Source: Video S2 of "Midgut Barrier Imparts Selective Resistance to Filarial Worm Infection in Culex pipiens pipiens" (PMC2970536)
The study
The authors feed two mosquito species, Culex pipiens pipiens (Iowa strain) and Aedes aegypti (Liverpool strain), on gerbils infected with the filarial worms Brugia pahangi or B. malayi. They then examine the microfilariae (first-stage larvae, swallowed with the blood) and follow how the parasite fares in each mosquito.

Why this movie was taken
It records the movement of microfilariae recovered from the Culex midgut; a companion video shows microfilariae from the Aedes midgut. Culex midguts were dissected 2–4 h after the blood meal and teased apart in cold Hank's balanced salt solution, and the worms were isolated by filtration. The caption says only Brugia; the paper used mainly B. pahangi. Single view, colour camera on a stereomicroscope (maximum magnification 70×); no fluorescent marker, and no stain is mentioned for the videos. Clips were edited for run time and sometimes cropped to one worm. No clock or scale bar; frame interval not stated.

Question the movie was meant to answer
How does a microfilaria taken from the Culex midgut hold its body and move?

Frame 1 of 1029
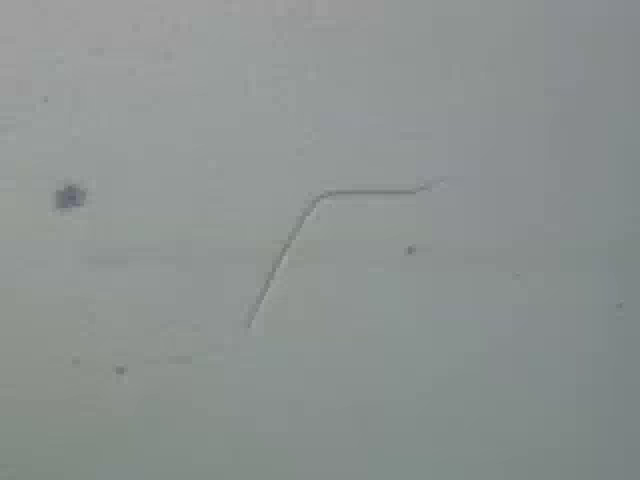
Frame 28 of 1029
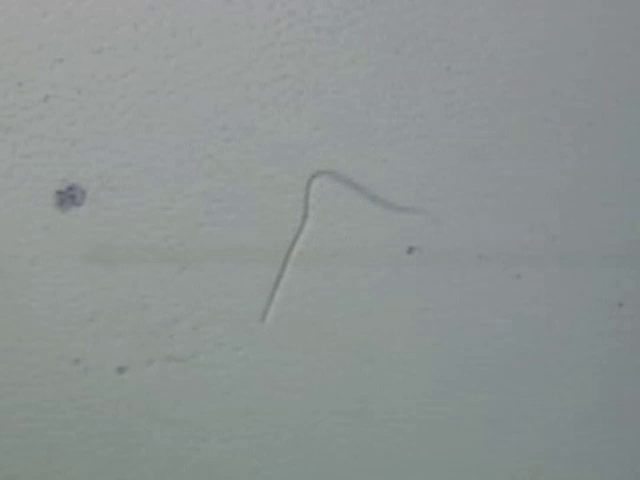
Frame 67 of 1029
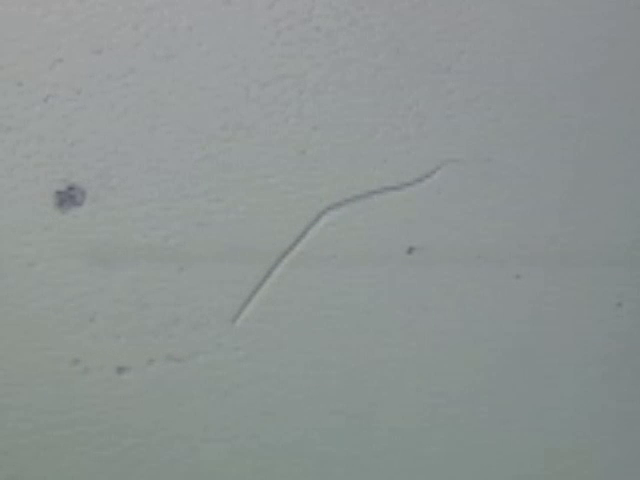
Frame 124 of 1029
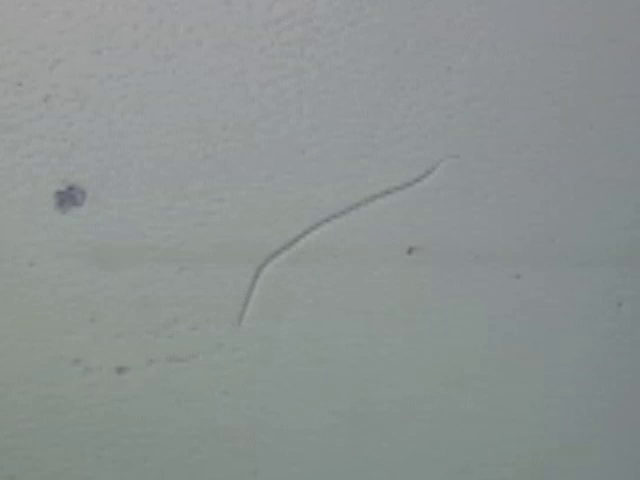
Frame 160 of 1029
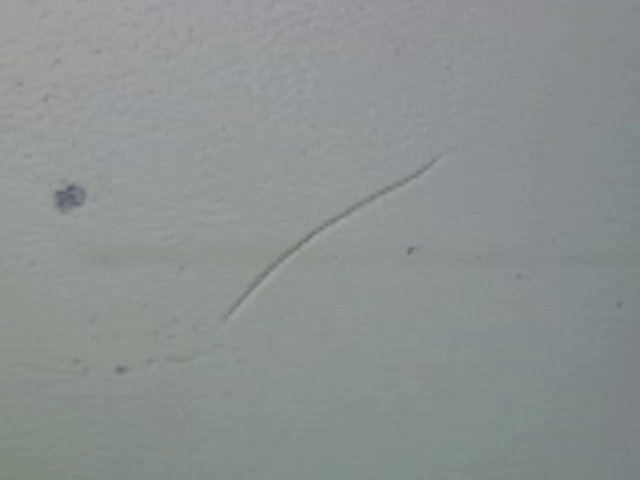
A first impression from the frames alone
Almost every posture looks like part of one fixed alternating template, shown in two mirror versions; the flips appear as a burst starts from rest. Seen: reading from the plain end toward the faint end, bends at the plain-side mid-body site, the faint-side mid-body site and the faint end turn left-right-left at 28 (first and third weak), 763-784 and 988-1027, but right-left-right at 235-241. Rest shapes match in weaker form: right arc with left end curve at 88-176 and 939-968, left arc with right end curve at 382-470. The version changes between 176 and 206-235 and again between 704 and 763, both at burst onset; no flip occurs between 968 and 988. At 616-704 the end curve is almost absent before it returns with the opposite sense. Inference: the worm may turn a nearly standing curvature pattern up and down instead of advancing its phase as an undulating nematode does, and the flip may be a roll or a switch of active side coupled to contraction onset. The notes report the reversals but not the link between rest and burst shapes or the onset timing. Two flips are few.

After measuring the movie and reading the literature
One damaged filarial larva bends at fixed places
In the one movie of a microfilaria taken from a Culex midgut, bends switch on and off at about six fixed places instead of travelling along the body, and in both complete episodes the mid-body changed side when the first of two opposite bends let go, not by a flip of the whole body pattern.

This rests on one worm in one edited clip, and no second Culex-derived worm exists to test it. The healthy Aedes worm could not be traced, so the contrast is by eye plus a shape-overlap score that also falls with tumbling.

The source paper says microfilariae from the Culex midgut are stiff and bent at angles instead of thrashing in sigmoid waves. The first reader saw one alternating template worn in two mirror versions, flipping as a burst begins. I traced the midline in every kept frame and mapped curvature over time.

The alternation is real: 4 of 4 multi-bend postures, three left-right-left and one right-left-right, and the two mid-body bends were never on the same side. Rest arcs oppose the end curve in 6 of 7 rests.

The single template is too broad. Only 80 of 493 frames carry the three-bend pattern, and the leading mode explains under half of the variance. A detector not told where to look finds six clusters of bends along the body, and in all nine holds measured bends stay within 1% of body length. The same PCA recognises a synthetic travelling wave but finds none here. A stepwise wave is still possible, since after each mid-body release (3 of 3) a same-side bend appears nearer the plain end.

The flip is not of the whole pattern at any of three onsets. At 199-203 only the faint end reverses; at 733-747 the end curve comes back from zero and the mid-body keeps its old side; at 985 the mid-body reverses but the end does not. In both complete episodes the mid-body changes side later, when the plain-side bend releases while its partner still holds (249-261 and, mirrored, 785-797). The next rest keeps the partner's side, 3 of 3. In the opening posture, though, the two bends faded together, so two episodes do not make a rule.

Hold times repeat at four sites (80/80, 50/44, 56/54, 34/30 frames). Against this, the first mid-body hold was 58 frames and twice as bent, perhaps cut by the clip's start, and the end site stays curved for hundreds of frames. The test was post hoc: P about 0.002 without that hold, 0.013 with it. No splice was found, but a cut inside a still hold would not show.

Cause is untested. Damaged muscle and hypodermis, intact in Aedes-derived worms, could give soft points or local spasm. Held bends with rolling flips are known in sleeping C. elegans, and sign flips in its embryos. What is new is detail within the paper's own 'kinked' phenotype.

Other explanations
1. One standing curvature mode crossing zero at burst onset (first reader). For: alternation 4 of 4, two near-mirror episodes, net phase 0.05 turns. Against: mode 1 only 43-49%; A and B release 34 and 46 frames apart; whole pattern flips at 0 of 3 onsets. About 7%.
2. Whole-body 180 degree roll. For: would mirror everything; known in sleeping C. elegans. Against: sites do not reverse together. A twist limited to the faint end at 199-203 is not excluded. About 7%; the decisive test (internal landmark) cannot be run at this resolution.
3. Frozen or stepwise travelling wave. For: A before B in both episodes; after B releases, a same-side bend appears nearer the plain end (B1 to s 0.21, B2 to s 0.08, B3 to s 0.21, 3 of 3), and residual curvature shifts a little toward the plain end after frame 60. Against: no sliding in 9 of 9 holds; PCA not in quadrature, whereas a synthetic wave gave 52/41%. About 15%, and compatible with fixed sites.
4. Cut, retiming or drift. Against: textured background stable to about 0.3 px, intermediate shapes visible. A cut inside a still hold would be invisible, so hold times are the least safe part. The small dot's registration failed and was not used.
5. Sticking to dish or sheath. Not excluded; against it, bends stay at body positions while plain end and mid-body move. About 10%.

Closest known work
Nearest: PMC2970536 (source; passages, Figs 1-3 and both videos opened): same worm described as kinked and stiff. What is left as new: bends recur at six fixed sites without sliding, an opposed mid-body pair appears in mirror versions, and its staggered release (2 of 2) sets the resting side. PMC4099128 (opened in passages): sleeping C. elegans freezes body positions, keeps 1-2 actively held static bends and flips by rolling; differs in being healthy, with whole-body roll. PMC9448323 (opened in passages): C. elegans embryos flip between all-dorsal and all-ventral coils along one mode without synaptic transmission; differs in being a whole-body coil. PMC11161659 (opened in passages): tracks 74 points and bending angles in B. malayi microfilariae; a usable method, no fixed-site result seen in the passages. PMC2276863 (title/abstract only): four modes explain 95% of C. elegans shape.

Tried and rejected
Whole-pattern flip at onset (0 of 3). Single dominant mode. Travelling phase (not found; synthetic control passes). Splice or drift at 201, 733, 985 (no sign). Motion of bends after about 990 (trace shortening, not used). Aedes curvature trace (failed); shape overlap instead: median IoU at 4 frames 0.85 Culex versus 0.21 Aedes, at 20 frames 0.62 versus 0.17, but Aedes rotation and defocus lower it too, so it shows faster shape change only. Strict site-specific hold time as a general rule (weakened by the first B hold, the E site and the 30% threshold).

